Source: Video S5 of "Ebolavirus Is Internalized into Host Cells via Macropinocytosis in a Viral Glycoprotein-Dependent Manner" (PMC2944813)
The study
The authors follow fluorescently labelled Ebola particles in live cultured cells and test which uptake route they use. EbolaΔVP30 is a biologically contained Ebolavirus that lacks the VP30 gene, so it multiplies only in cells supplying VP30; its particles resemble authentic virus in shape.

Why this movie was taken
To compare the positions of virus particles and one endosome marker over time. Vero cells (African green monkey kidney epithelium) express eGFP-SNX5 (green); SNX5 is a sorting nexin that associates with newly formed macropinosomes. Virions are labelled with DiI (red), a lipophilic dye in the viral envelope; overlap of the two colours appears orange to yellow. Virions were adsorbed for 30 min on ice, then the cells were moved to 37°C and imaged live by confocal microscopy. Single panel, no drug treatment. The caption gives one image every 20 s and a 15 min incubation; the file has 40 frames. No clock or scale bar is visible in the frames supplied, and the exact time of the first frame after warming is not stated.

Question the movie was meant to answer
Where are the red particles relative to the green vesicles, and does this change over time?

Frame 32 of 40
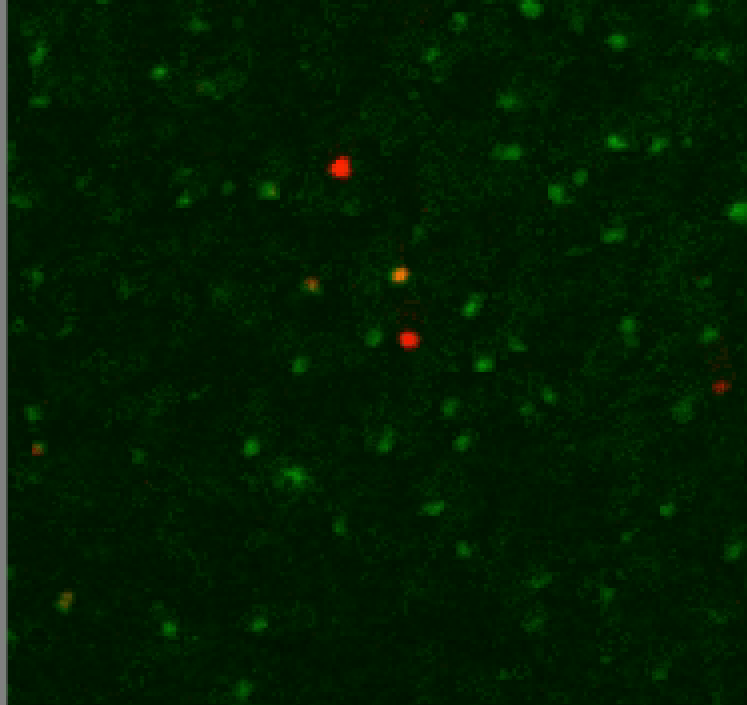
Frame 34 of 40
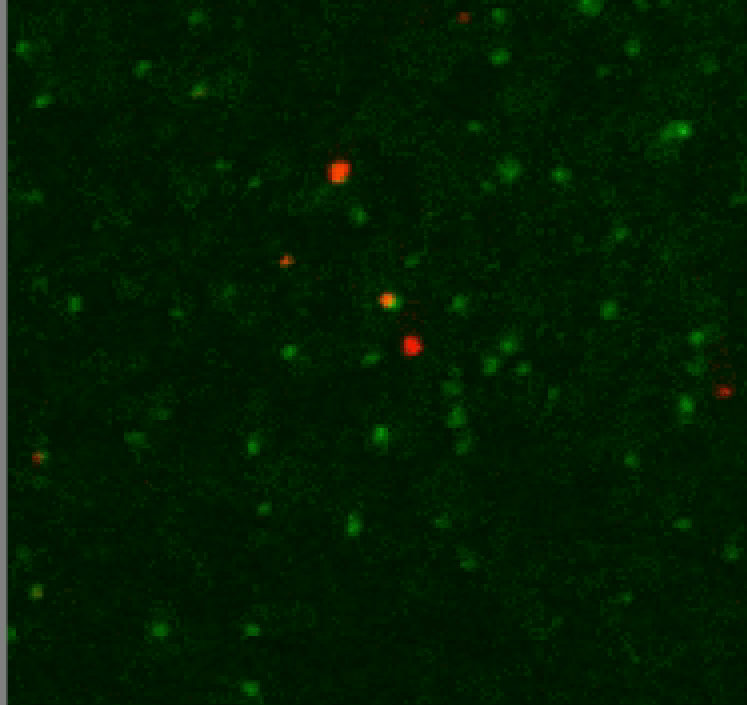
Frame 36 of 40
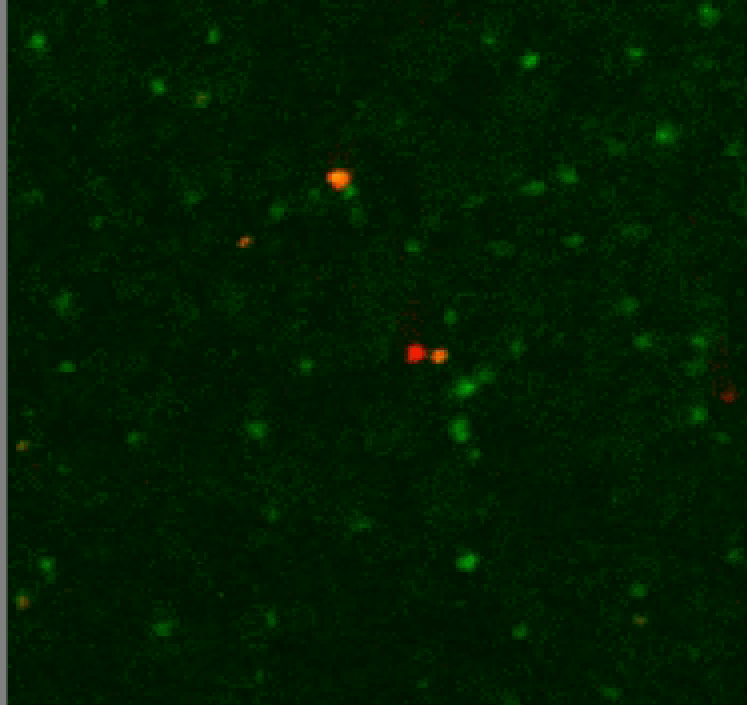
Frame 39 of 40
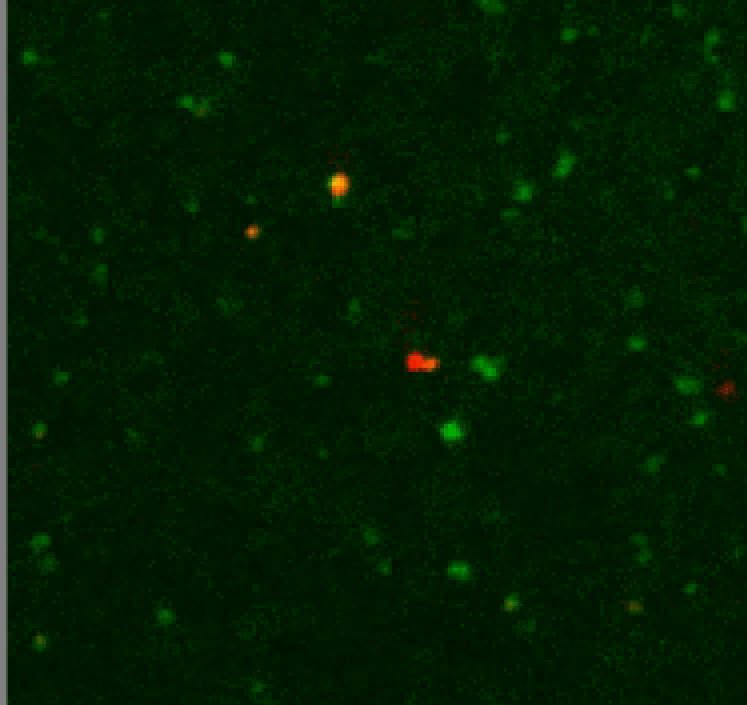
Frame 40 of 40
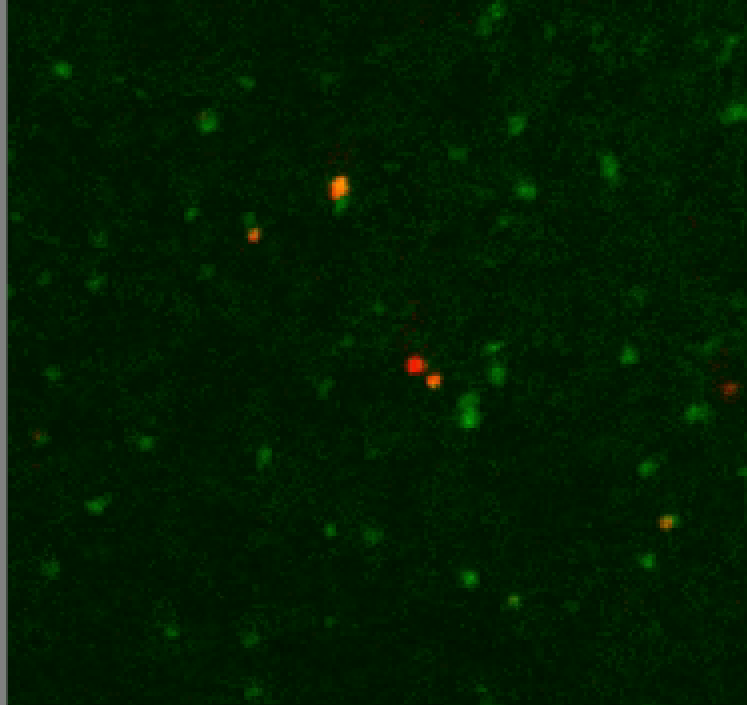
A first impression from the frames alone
A stationary virion or aggregate switches from bare to strongly SNX5-positive in about 40-60 s, while the nearest SNX5 puncta stay separate. Frames: the particle is bare in frame 33, partly SNX5-positive in 34 and strongly positive by 35-36, then stays so to the end. It moves only with the drift it shares with the lower central virion. The nearest distinct SNX5 punctum, below it, is still separate in 34-36 while the signal on the particle rises. An earlier SNX5 contact on its opposite side (27-29) came and went without this gain. Inference: SNX5 may assemble from the cytosol onto a newly formed or newly competent virus-containing membrane, rather than arrive by fusion of a visible vesicle. This would be a single-particle view of the moment a compartment acquires SNX5 identity. Vesicles arriving along the optical axis remain possible.

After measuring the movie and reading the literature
Ebola particle gains SNX5 by an unresolved route
In one movie a nearly still Ebola particle or clump went from almost no SNX5 signal to the brightest SNX5 spot measured in the field over about five frames, as did three other tracked particles more weakly, but the images cannot tell whether SNX5 came from the cytosol or from vesicles.

What cannot be tested comes first. The movie is one confocal plane at a nominal 20 s per frame, with processed colours, no membrane marker and no lipid probe. It cannot show whether SNX5 came from the cytosol or from vesicles.

The rise itself is real. Mean SNX5 signal inside the outline of the brightest DiI particle goes from 14 at frame 33 to 41, 68, 72, 87 and 99 at 34-38, while DiI does not rise. The similarly red lower particle stays dark until a yellow neighbour overlaps it at 39. The codec reset at frame 25 is too early to matter. Four of seven particles tracked for at least ten frames gain SNX5 lastingly; this is the strongest.

The description needs correction. The rise takes about five intervals, not two or three. Weak, passing overlap occurred earlier, in frames 9-16 and 26-29. Neighbours do not all stay apart: at 34 a streak points toward the particle after a bright punctum has gone, and at 36 a lobe touches it, merges and persists as a tail.

These pictures suggested vesicle delivery to me, but chance tests weaken that. As much green is lost around 10.7% of random sites in one frame. Contact with a punctum was seen around 3 of 4 onsets, yet random sites have one in 58% of four-frame windows, and one onset had none. The larger gain, from 34 to 38, has no matching loss within 80 pixels; a rise that large occurs at 2.4% of random sites, though this site was chosen because it brightened. These results favour cytosolic recruitment or vesicles from outside the plane. The one-sided start, the streak and the docked lobe favour neighbouring membrane. I put vesicle supply of any kind at about 50%, mainly cytosolic recruitment at 40%, and overlap or artefact at 10%.

Controls are thin. Five influenza tracks show no lasting SNX5 gain, with one single-frame passing vesicle. Three clathrin and two caveolin tracks show none. No second Ebola plus SNX5 movie exists.

The source paper shows this particle in Figure 3A, red at 0 min and arrowed with SNX5 at 10 and 15 min. Figures 7, S6 and S7 add still images only. The 10 min panel matches no movie frame by eye, so seconds are uncertain. SNX5 recruitment to young macropinosomes is known, and vaccinia macropinosomes show both lipid-probe recruitment and fusion. What remains new is one graded time course, without a mechanism.

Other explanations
1. Cytosolic recruitment as the main source, the first reader's idea (about 40%). For: graded rise, no punctum within 8-32 px in the three frames before onset, no matching local loss from 34 to 38, final signal above any red-free punctum at frame 38 (35.9k against 23.8k). SNX5 is recruited to new macropinosomes through PI(3)P/PI(3,4)P2. Against: one-sided start, streak and docking lobe; a neighbour at 20 s sampling can arrive unseen.
2. An SNX5 vesicle lying over or under the particle without joining (about 7%). For: single plane. Against: lasts for seven frames (34-40) and is unusually bright.
3. Bleed-through, focus, compression or display artefact (about 3%). The keyframe reset is at frame 25, red does not rise, and the lower red particle stays dark in green.

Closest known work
Nearest: PMC2944813 (source, opened): the same particle before and after SNX5 gain in Figure 3A. Left as new: only the graded single-particle time course and the unsuccessful attempt to assign its source. PMC2576169 (opened in passages): SNX5 recruited to new macropinosomes, and cites live tracking of SNX5 on bodies and departing tubules; no virus. PMC2966440 (opened in passages): SNX5 on patches of macropinosomes within 5 minutes of formation; no virus. PMC4973667 (opened in passages): live vaccinia macropinosomes show both PI(3)P-probe recruitment and fusion of virus-bearing Rab5 vacuoles; different virus and markers. PMC2940741 (opened in passages, no SNX5 passage returned): Ebola macropinocytosis with EEA1/Rab markers.

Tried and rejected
My own first reading, that local loss of puncta shows vesicle delivery, did not survive: random sites lose as much in 10.7% of cases. Contact at onset as evidence: not above chance on four events. Bleed-through or focus change: no supporting red rise, and the lower particle is a negative. Keyframe reset: at 25, not 33-38. A green peak in the influenza control at frame 17 is a passing vesicle; a 45-frame 'track' there is the grey border and was discarded. A check returned nothing; the contact table in a check had an indexing error (y read as green signal), corrected in a check.

